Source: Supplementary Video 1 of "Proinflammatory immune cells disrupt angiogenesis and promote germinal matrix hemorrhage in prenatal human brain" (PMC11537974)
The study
The authors examine how microglia, macrophages and other immune cells relate to the young, growing blood vessels of the prenatal human and mouse brain, especially in the ganglionic eminences (the germinal matrix in humans), a region prone to bleeding in preterm infants.

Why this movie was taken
It is part of the basic description of these cells in normal mouse embryos, with no experimental treatment. It shows the lateral ganglionic eminence of an embryonic day 12.5 Cx3cr1+/GFP embryo, still attached to its placenta in warmed, oxygenated artificial cerebrospinal fluid, with the developing skull and cortex removed. Green: GFP in Cx3cr1-expressing macrophages/microglia. Red: 70 kDa Texas Red dextran, injected through the placenta to label the blood vessels. Two-photon imaging, single panel; whether this is one plane or a projection is not stated. Frames were registered after acquisition, so black edge bands are probably from alignment. The printed clock, read as min:s, runs from 00:00 to 10:17 over about 250 frames (about 2.5 s apart). Scale bar 10 µm.

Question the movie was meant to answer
How do the green cells behave over time, and how are they positioned relative to the blood vessels?

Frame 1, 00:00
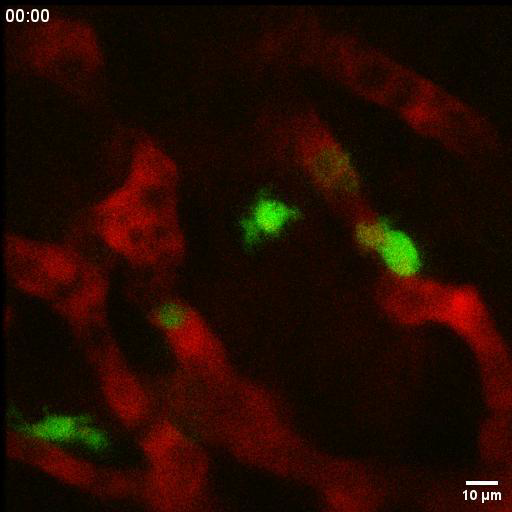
The embryonic lateral ganglionic eminence is a proliferative zone that is being vascularised while yolk sac-derived macrophages, the future microglia, colonise it. Cx3cr1-driven GFP marks these cells, and possibly some circulating myeloid cells. Texas Red dextran is a large plasma tracer, so it outlines perfused lumens rather than endothelium. The living placental connection should keep blood moving, and the movie asks whether macrophages patrol, stay on vessels or travel within them.

At the start, the plexus is filled and the tissue between vessels is nearly dextran-free, so its walls are largely retaining the 70 kDa tracer. Dark patches within the plasma are probably blood cells excluding dye, mostly nucleated erythroid cells at this age.

The GFP cells differ in form and position. One sits in the parenchyma between vessels, its roughly 10 µm body extending short, blunt processes, as expected of an immature microglia probing its surroundings. Another lies elongated beside a vessel at the lower left. A smooth, ovoid cell, about 15 µm long, abuts a poorly filled vessel stretch, next to a dimmer round cell. That cell and other dim, round profiles overlap the dextran. They could be inside the lumen, or on the wall just above or below focus; whether they move with the blood should help decide.

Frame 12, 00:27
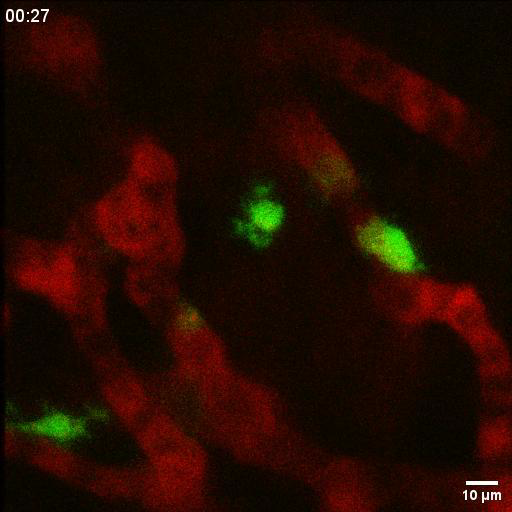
Blood is moving through the plexus while the GFP cells largely hold their ground. Between successive frames the dye-excluding gaps rearrange along the vessels, as expected of passing blood cells, although sampling is too coarse to give direction or speed. The dim GFP cells overlapping dextran are not swept along. The upper one stays put, and the lower one shifts only about 6 µm along its vessel, so free circulation is unlikely. They could be crawling or stuck inside the lumen, or pressed against its outer wall. A dextran-bright spot appears over the lower cell, perhaps endocytosed tracer or just overlapping plasma.

The brighter cells remodel within seconds, probably through actin-driven protrusion and retraction. The parenchymal cell withdraws its vessel-facing process while rounded, loop-like extensions form on the opposite side. The elongated cell retracts its blunt lobe but puts out a thin process. The ovoid cell loses its smooth outline, broadens over its dim neighbour and forms a small pointed tip, making it an active cell; overlap alone does not show engulfment.

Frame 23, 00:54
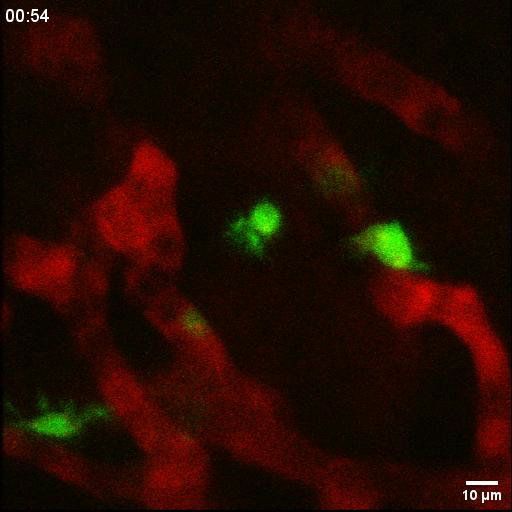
The macrophages are extending and withdrawing processes while their bodies stay almost in place, which looks like local surveillance rather than migration. The parenchymal cell pulls back its upper process midway through the interval and concentrates its extensions on one side, where the earlier loops have become a branched tuft. The elongated cell puts out several thin processes, and the one along its long axis now reaches the edge of the neighbouring vessel, so contact is possible.

The ovoid cell gathers into a compact body with a process tapering at each end. Its dim "neighbour" now merges into one of these, so it may have been a deeper part of the same cell. Blood cells keep passing in the vessel beside it, and plasma refills the stretch at its edge, so this side is not stagnant; whether it plugs the lumen or sits outside remains open.

The dim vessel-associated cells shift only 1–3 µm despite this flow, suggesting attachment. The lower cell's dextran-bright spot varies in strength but keeps reappearing inside its outline as it moves. Tracer carried in a vesicle would explain that better than chance overlap with plasma, though the plasma around it keeps this tentative.

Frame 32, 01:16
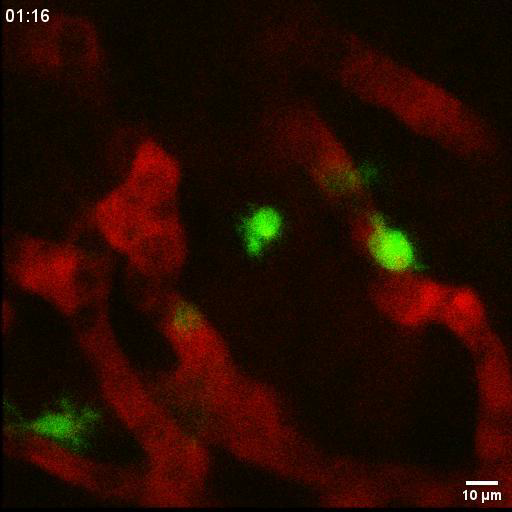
The macrophages keep redirecting their processes without relocating, so any vessel contact looks like brief sampling. The elongated cell draws back the process that had reached the neighbouring vessel by a few micrometres, mostly late in the interval, and spreads a broader extension toward the vessel on its other side. The parenchymal cell condenses its branched tuft into a short lobe close to its body.

The ovoid cell withdraws its sideways process by about 01:09, then sends one along the vessel axis toward the dim upper cell. Plasma intermittently appears along its flank, so dextran can reach past part of the cell. That argues against a complete plug there, but fits either a cell partly filling the lumen or one pressed against its wall.

Beside the upper dim cell, faint GFP strengthens outside the dextran-filled lumen. If it is that cell's process, it favours a perivascular position, though a second cell entering focus could explain it. The lower dim cell creeps about 3 µm back along its vessel, reversing its earlier shift while blood cells continue to pass. Flow alone would not readily drag it both ways, so it is probably crawling, on either face of the wall.

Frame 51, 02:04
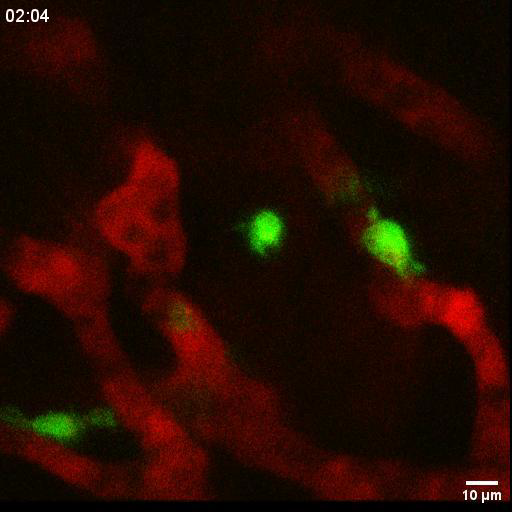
The macrophages are reorganising from many-sided probing toward fewer, aligned extensions, again with little movement of their bodies. The elongated cell changes most: by about 01:49 it has withdrawn its broad side extensions and become a spindle with a process at each end, one again reaching the neighbouring vessel's edge. This polarisation can precede migration, but the body has not advanced, so renewed sampling of the vessel is equally likely. The parenchymal cell pulls in most of its tuft and rounds up, leaving short stubs.

The ovoid cell extends its process toward the upper dim cell until about 01:39, then shortens it to a small knob while its opposite end thickens toward the dextran-filled vessel. A gap remains at the end, so sustained contact is not evident.

The upper dim cell shifts about 3–4 µm toward it. The faint GFP beside that cell fades as the cell dims, consistent with one cell, but nearby dextran fades too, so a focus change could explain both. Its perivascular position remains unproven.

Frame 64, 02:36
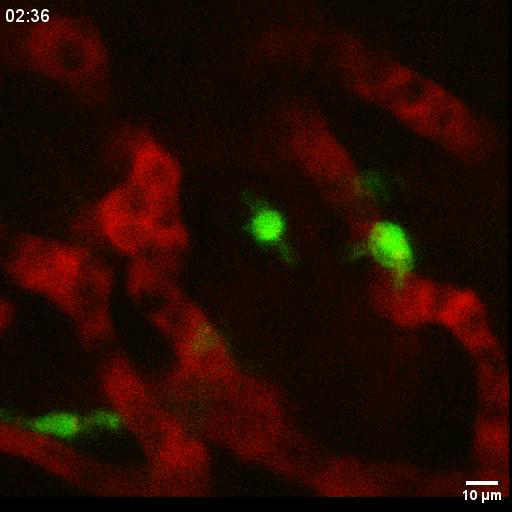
The two dim vessel-associated cells now behave differently, which suggests that they occupy different compartments. The lower one travels about 10 µm along its vessel, most of it after 02:26, and stays within the dextran outline. That is far faster than its earlier creep yet much slower than free circulation, which fits a leukocyte crawling or rolling on the inner wall, although movement along the outside is still possible. The upper cell's overlap with plasma fades from about 02:13 as GFP strengthens just outside the lumen and dextran brightens nearby. Unlike the earlier joint fading, this favours a perivascular cell shifting around the vessel. A second cell could explain it, and exit from the lumen is not shown.

The brighter cells keep sampling in place. The parenchymal cell replaces its stubs with two opposed thin processes by 02:26. The ovoid cell loses its knob, lengthens then shortens its process toward the filled vessel, and sends out a new side process late. The elongated cell's tip swells into a lobe at the vessel edge, so contact may be persisting.

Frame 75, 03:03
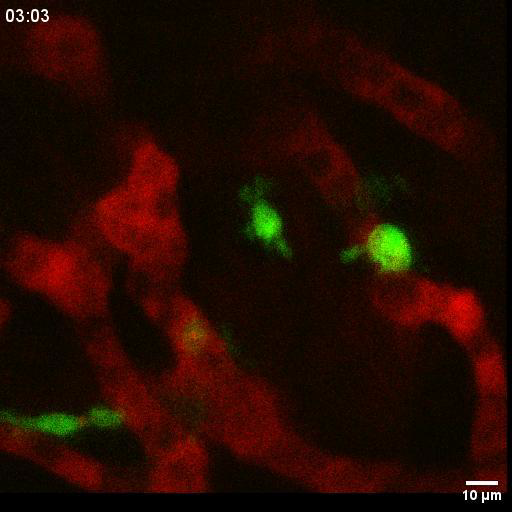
The ovoid macrophage withdraws its contact with the filled vessel and invests in its side process instead. The tip overlapping the vessel shortens from about 02:41 and is gone by 02:58. The body then rounds, while the side process ends in a small bulb pointing into the parenchyma. Dye-excluding gaps keep rearranging in that vessel before and after retraction, with plasma segments between them consistent with blood cells in near single file, so the process was probably not controlling flow there.

The parenchymal microglia elongates from about 02:53. Its upper process widens into a branched, looped tuft and the opposite one thickens, with little body movement. The elongated cell keeps its lobe at the vessel edge throughout, its steadiest apparent contact yet.

The lower dim cell turns round, creeping 3–4 µm back along the vessel after its rapid advance. A cell carried by flow should not reverse, so it is probably adhering and crawling. Faint GFP becomes clearer just outside the lumen beside it. A neighbouring perivascular cell or a part of the same cell could explain this, so my intraluminal-crawling reading is now less secure.

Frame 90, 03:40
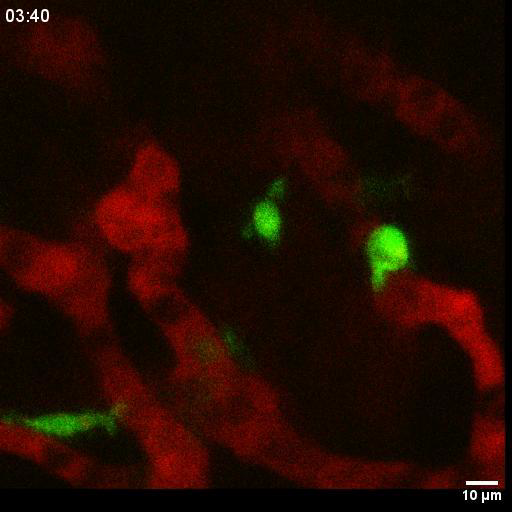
The ovoid macrophage swaps its parenchymal probe for a renewed approach to the vessel, showing that withdrawal from the wall was temporary. Its bulb-tipped side process is mostly retracted by 03:15. A lobe grows at the vessel-facing pole by 03:23 and tapers to a roughly 7 µm process that reaches the edge of the lumen. Trains of blood cells separated by plasma keep passing before and after the tip arrives, again arguing that the process does not gate flow.

The parenchymal microglia replaces its lower process with a shorter stub by 03:15 and gathers its upper tuft into one process that swings toward the nearby vessel. The elongated cell resorbs its lobe but keeps a thin forked tip at the wall, so contact probably persists with a smaller footprint.

The lower dim cell advances again, about 6 µm along the vessel, and dims late, while the GFP outside the lumen lengthens along the wall. Both remain visible together, which suggests two cells, though one cell straddling the vessel is possible. The upper dim cell now lies almost wholly outside the visible lumen at nearly unchanged total GFP, with a fine extension away from the wall, strengthening its perivascular reading.

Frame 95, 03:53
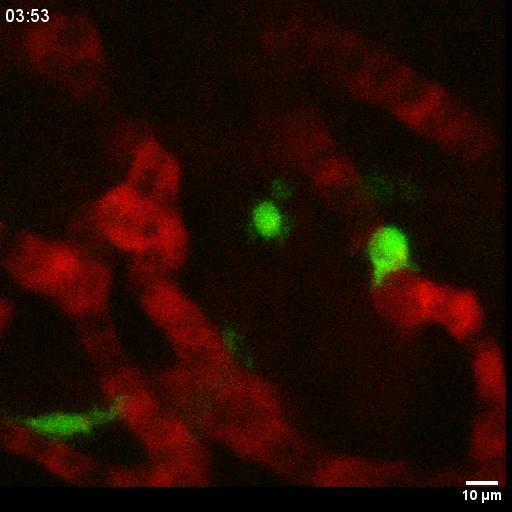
The GFP signals at the lower vessel now separate, supporting two cells there. The dim profile overlapping plasma slips about 5 µm farther along by 03:43 and spreads into a fainter GFP haze that has lain over the wider part of this vessel since the start; by about 03:48 it is no longer distinct, while the cell along the outer wall stays. This makes a single straddling cell less likely. The haze gains much less signal than the dim cell loses, so that cell may have left the focal plane or detached into the flow; no departure is captured, so neither can be claimed.

The ovoid macrophage exchanges its narrow vessel-directed process for a shorter, broader base, with a second small point by 03:53, so it maintains apposition by spreading as blood cells continue to pass. The elongated cell resorbs one prong of its fork by about 03:50 but holds the other at the wall. A small dextran-positive spot stays within its body, away from the lumen, throughout, suggesting endocytosed tracer, although autofluorescence is possible. The parenchymal microglia rounds up as its upper process thins, leaving a faint tip that is probably still connected, perhaps out of focus.

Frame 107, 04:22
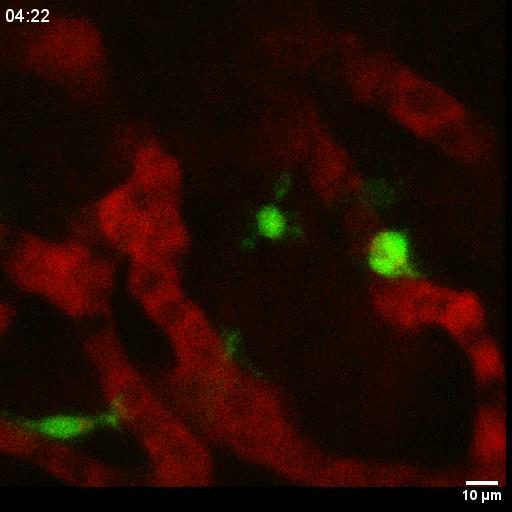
The macrophages again swap one set of probes for another while staying in place. The ovoid cell gives up its broad apposition to the vessel: its base shortens by about 04:03 and the body is nearly round by 04:08, leaving one short point angled toward the wall. Blood cells keep passing in single file, so this retraction also brings no visible change in flow.

The parenchymal microglia does the opposite. It regrows a lower process from about 03:58 and ends with three thin, partly bulb-tipped extensions, and its upper tip is now visibly joined to the body. The elongated cell keeps its process at the neighbouring vessel, thinning the shaft while the tip turns up along the wall, so this remains the longest-lasting apparent contact.

On the lower vessel, the outer cell compacts and trails a fine process along the wall. The older GFP haze over the plasma narrows into a band whose near end meets this cell, so part of the haze may be an out-of-focus extension of it spread over or under the vessel. The haze therefore says little about where the lost dim cell went. The upper perivascular profile draws in its far end toward the vessel.

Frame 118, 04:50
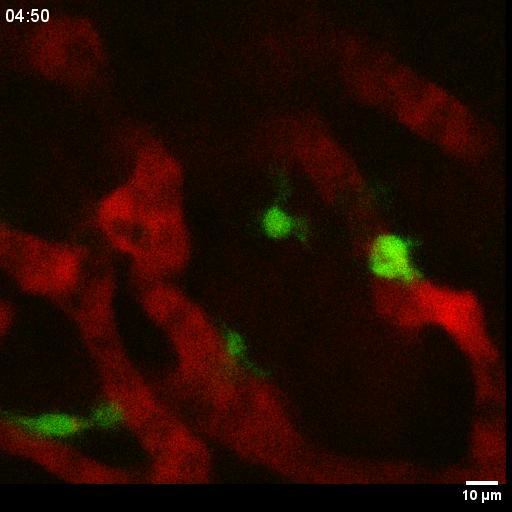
The elongated macrophage converts its fine vessel contact into a broad one without letting go, which suggests it is remodelling an anchored or sampling tip rather than searching at random. The upturned end shortens by about 04:32, then swells by 04:37 into a rounded lobe that stays against the neighbouring wall. The body shifts only 2–3 µm the other way, so cytoplasm or membrane has probably moved into the tip without the cell advancing. The dextran-positive spot now lies where the body narrows into this process and is still separate from the lumen, which fits an endocytic vesicle.

The parenchymal microglia withdraws its lower process by about 04:37 and extends the one facing the ovoid cell. The ovoid cell broadens its vessel-directed base and sprouts a short opposite point by 04:45.

The outer cell on the lower vessel gathers itself: the haze over the lumen shortens toward it and the cell's GFP roughly doubles, as if it were pulling in a broad, out-of-focus part draped over or under the vessel. A second cell moving up to it could look similar. The upper perivascular cell eases back over the vessel edge by about 2 µm. Blood cells continue to pass.

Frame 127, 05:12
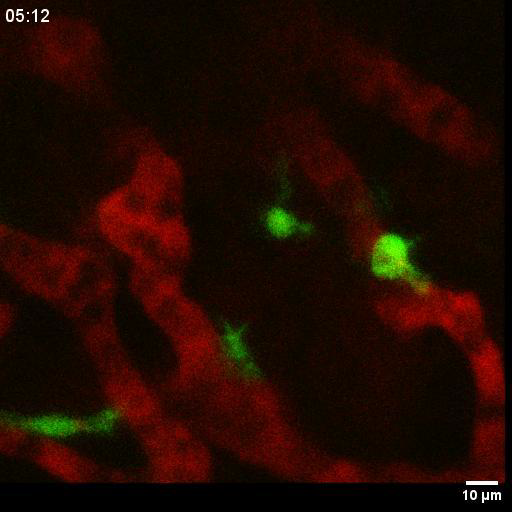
The wall-associated macrophages are redistributing cytoplasm within their vessel-facing parts, with little movement of their bodies. The outer cell on the lower vessel changes most. From about 04:57 its compact body and fine trailing process merge into a thicker, brighter spindle spread along the wall, and the haze over the lumen is gone, which supports the idea that part of this cell had lain out of focus. By 05:12 short spikes fan from its upper end, one toward the parenchyma. It is clearly an active cell, probably using actin-driven protrusions to probe both vessel and tissue.

The ovoid cell draws its broad base into a narrower process that reaches about 4–5 µm farther, and its tip overlaps dextran by about 05:07. Optical blur at the wall could explain this, so entry into the lumen is not shown. The upper perivascular cell straddles the edge of its vessel.

The elongated cell's lobe tapers to a point at the wall while the shaft thickens, reversing the earlier swelling without losing apparent contact. Its dextran-positive spot stays at the narrowing, further favouring retained endocytic cargo. Blood cells keep passing.

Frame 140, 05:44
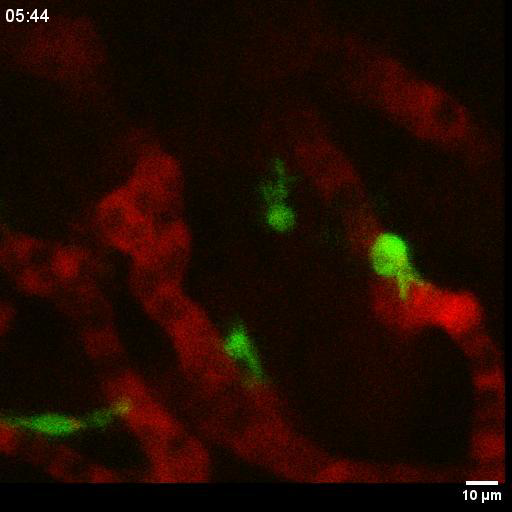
The vessel-associated macrophages are rebuilding their contacts, mostly without moving their bodies, so the wall itself seems to be what they sample. The elongated cell thins its shaft and, from about 05:27, its tip advances roughly 4 µm, ending as a small bulb that overlaps dextran from about 05:34. The bulb may be pressed over or under the vessel; optical blur makes entry into the lumen unproven. Its dextran-positive spot remains at the narrowing.

The upper perivascular cell is the exception. A faint patch of its GFP appears on the far side of the vessel from about 05:37 while the part on the original side dims, as if it were passing its body over or under the vessel.

The ovoid cell resorbs its opposite point and splits its vessel process into a fork by about 05:34, with one prong swinging over the plasma. Blood cells still pass in bands downstream, so this too leaves flow visibly unblocked.

The outer cell on the lower vessel collapses its fan of spikes into one by 05:34, then gathers its body against the wall with a trailing process, so its tissue probing was brief. The parenchymal microglia withdraws the process facing the ovoid cell and branches its upper one into a tuft, as its body dims, perhaps through a slight focus shift.

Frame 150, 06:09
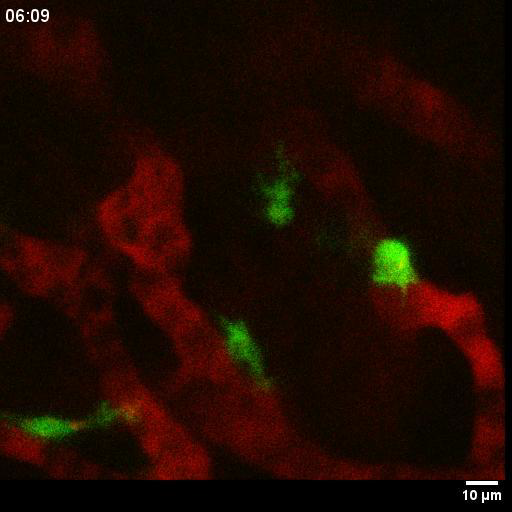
The upper perivascular cell crosses its vessel. Its GFP moves smoothly from one side to the other within about 25 s, and by 06:09 little remains on the original side. Total signal is much the same before and after, so one cell sliding over or under the lumen is the simplest reading; a second cell appearing as the first leaves focus is less likely but not excluded.

The ovoid macrophage replaces fine probing with broad apposition. It resorbs one prong of its fork by about 06:02, and its base then widens into a flat front that its body follows by 2–3 µm, as if cytoplasm were flowing in behind an adhesive edge. One thin spike still overlaps the plasma. A dye-excluding gap, probably a blood cell, appears just beneath this front at 06:02 and is gone by 06:04, so blood elements reach the cell's edge.

The elongated cell enlarges its bulb into a lobe reaching a few micrometres farther over the neighbouring vessel; its dextran-positive spot persists. The outer cell on the lower vessel respreads into a longer spindle along the wall.

The parenchymal microglia's rounded body shrinks as the base of its tuft brightens and a fine tip extends. This favours cytoplasm moving into the process over the simple focus shift I suggested earlier.

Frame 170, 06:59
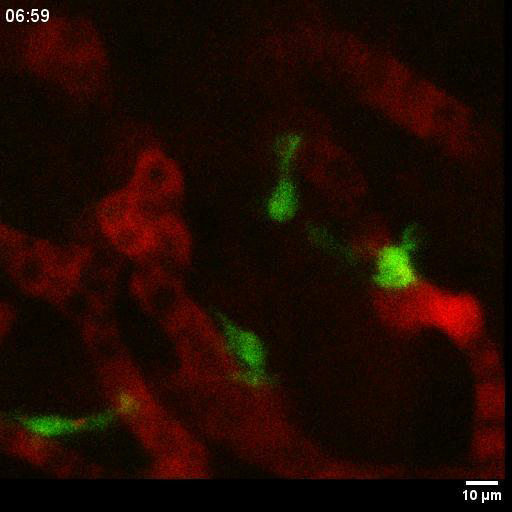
The perivascular cell completes its crossing while the other macrophages shift their active sides near the wall. By 06:26 its GFP lies almost wholly on the far side of the vessel, about 15–18 µm across from where it was two minutes earlier, and it draws out into a thin cell between the parenchyma and the ovoid cell. Such travel around a perfused vessel strengthens a perivascular reading; contact with the ovoid cell is not shown.

The outer cell on the lower vessel retracts its spindle into a rounded, hooked body by 06:26, with a small lobe over the vessel edge, then re-elongates from about 06:41. It ends about 3 µm farther along, with a process on the wall and a splayed foot at the opposite end, so rounding was a brief reset, not detachment.

The ovoid cell withdraws its plasma-overlapping spike by about 06:34 as a new process grows from its opposite pole, reaching roughly 8 µm with a branched tip. Its broad base stays at the vessel. Dextran now also appears at its far side, again arguing against a complete plug.

The parenchymal microglia gathers its tuft into one stalk with a cupped tip as its body refills, although focus may contribute. The elongated cell condenses its lobe into a bulb over the vessel, keeping its apparent contact and dextran-positive spot.

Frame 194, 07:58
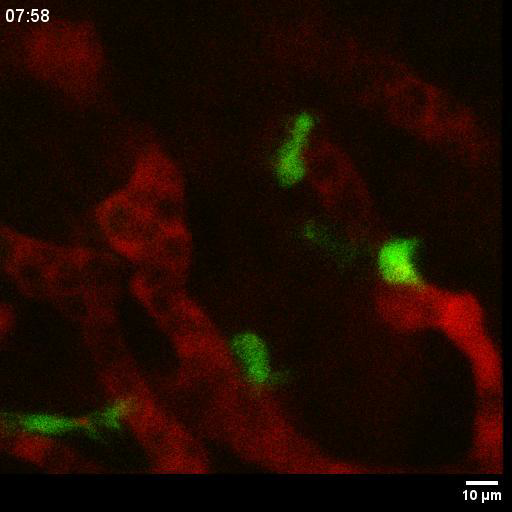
The parenchymal microglia now moves its body, its first clear relocation, so my surveillance-only reading no longer fits this cell. Its stalk tip advances and thickens from about 07:09, the body elongates into it, and the rear follows about 10 µm by 07:58, mostly after 07:18. A side process reaches toward the nearby vessel around 07:48, then is withdrawn. This order suggests an actin-based leading process stabilising before rear contraction pulls the body forward; whether the cell will keep going is unknown.

The cells at the vessel walls stay close to their sites. The ovoid cell exchanges broad apposition for a thin process that grows from about 07:18, overlaps the plasma edge by 07:48, then shortens; its opposite branch collapses to a hooked point. The outer cell on the lower vessel withdraws its wall-following process by 07:28 and compacts, keeping a faint foot toward the parenchyma. The elongated cell's bulb spreads into a branched ending at the vessel edge, its dextran-positive spot retained. Blood cells keep passing.

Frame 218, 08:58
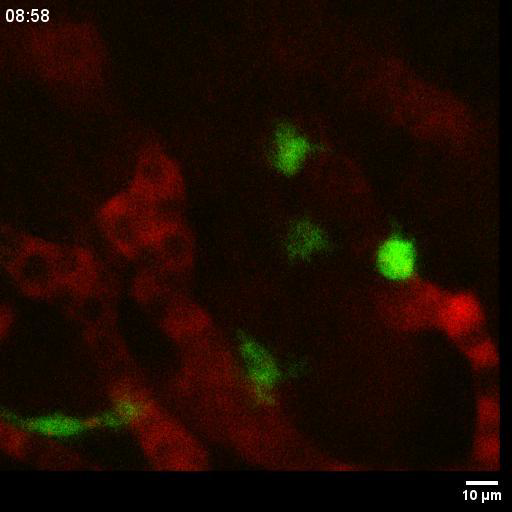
The parenchymal microglia pauses after its relocation, so one advance did not become sustained migration. Its leading stalk shortens from about 08:08 while the rear moves up only another 3 µm or so. The body then compacts, and by 08:48 a thin side process reaches toward the nearby vessel, as if the cell were returning to sampling.

The faint upper cell draws in the end facing the ovoid cell and gathers by 08:38 into a brighter, ragged body clear of the visible lumen. Having crossed the vessel, it now seems to be moving off the wall into the parenchyma, although a focus shift could add to the brightening.

The ovoid cell withdraws its plasma-overlapping tip by 08:18 and rounds up beside the wall. Afterward blood cells still pass in single file, their spacing changing between frames, so again the probe was not gating flow.

The outer cell on the lower vessel re-elongates along the wall from about 08:28 and its body slides about 4 µm farther, its lower end overlapping plasma, so it is creeping along the vessel rather than holding one spot. The elongated cell resorbs its side branches into one bulb over its vessel by 08:48, keeping its apparent contact and dextran-positive spot.

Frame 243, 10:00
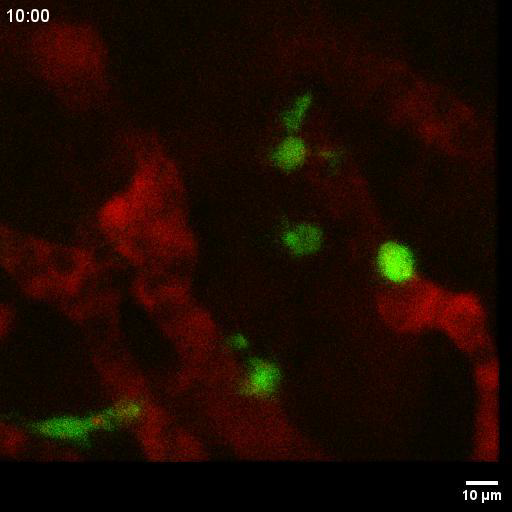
The macrophages shift from many-pointed probing to compact bodies, several keeping one or two long processes. The parenchymal microglia sprouts a process from about 09:18 in the direction of its earlier advance. By 10:00 this reaches roughly 12 µm, joined to a rounded body by a narrow neck. Its side process persists, and the forked tip now overlaps a faint perfused vessel. The body has not followed, so this could prime another step or simply be renewed sampling.

The outer cell on the lower vessel withdraws its parenchymal foot by about 09:30, then rounds up, leaving a small bulb along the wall; a tether too thin to see probably connects them, though shedding is possible. The faint upper cell smooths its ragged outline. The ovoid cell loses its last points but stays beside the wall as blood cells pass.

The elongated cell keeps its vessel contact and dextran-positive spot, while its thickening body moves about 3–4 µm toward the anchored tip, hinting at traction.

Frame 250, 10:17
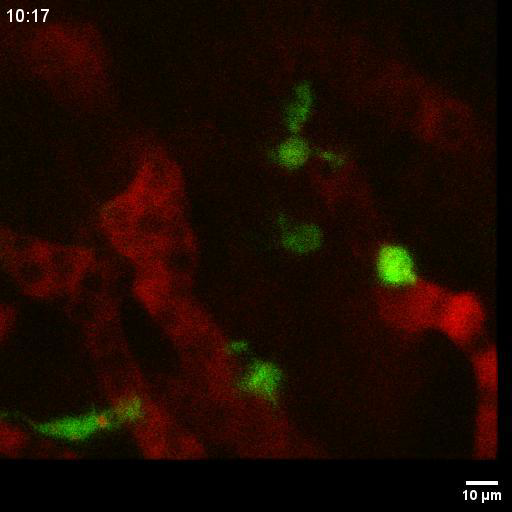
The elongated macrophage keeps feeding its body toward the vessel-anchored tip, strengthening the earlier hint of traction. The tip holds over the wall while the thick part of the cell moves about 3–4 µm closer, trailing a thin rear process. The dextran-positive spot also shifts slightly tipward and now lies within the thickened body, brighter than before, as expected of carried endocytic cargo, though autofluorescence remains possible.

The parenchymal microglia extends its leading process another 3–4 µm and thickens the neck, but its body stays behind, so a second step is still only prepared for, at most. Its side process narrows as the fork closes. The ovoid cell sprouts a small vessel-facing point by about 10:12, so rounding was again temporary. The outer cell's bulb flattens beside the wall without drifting off, favouring a hidden tether over shedding.

Blood cells keep rearranging past these cells. The movie therefore ends with persistent vessel association and constant remodelling in some cells, and slow relocation in others: the parenchymal cell's step, the perivascular cell's apparent crossing of its vessel and the outer cell's creep along the wall. Intraluminal entry remains unproven.

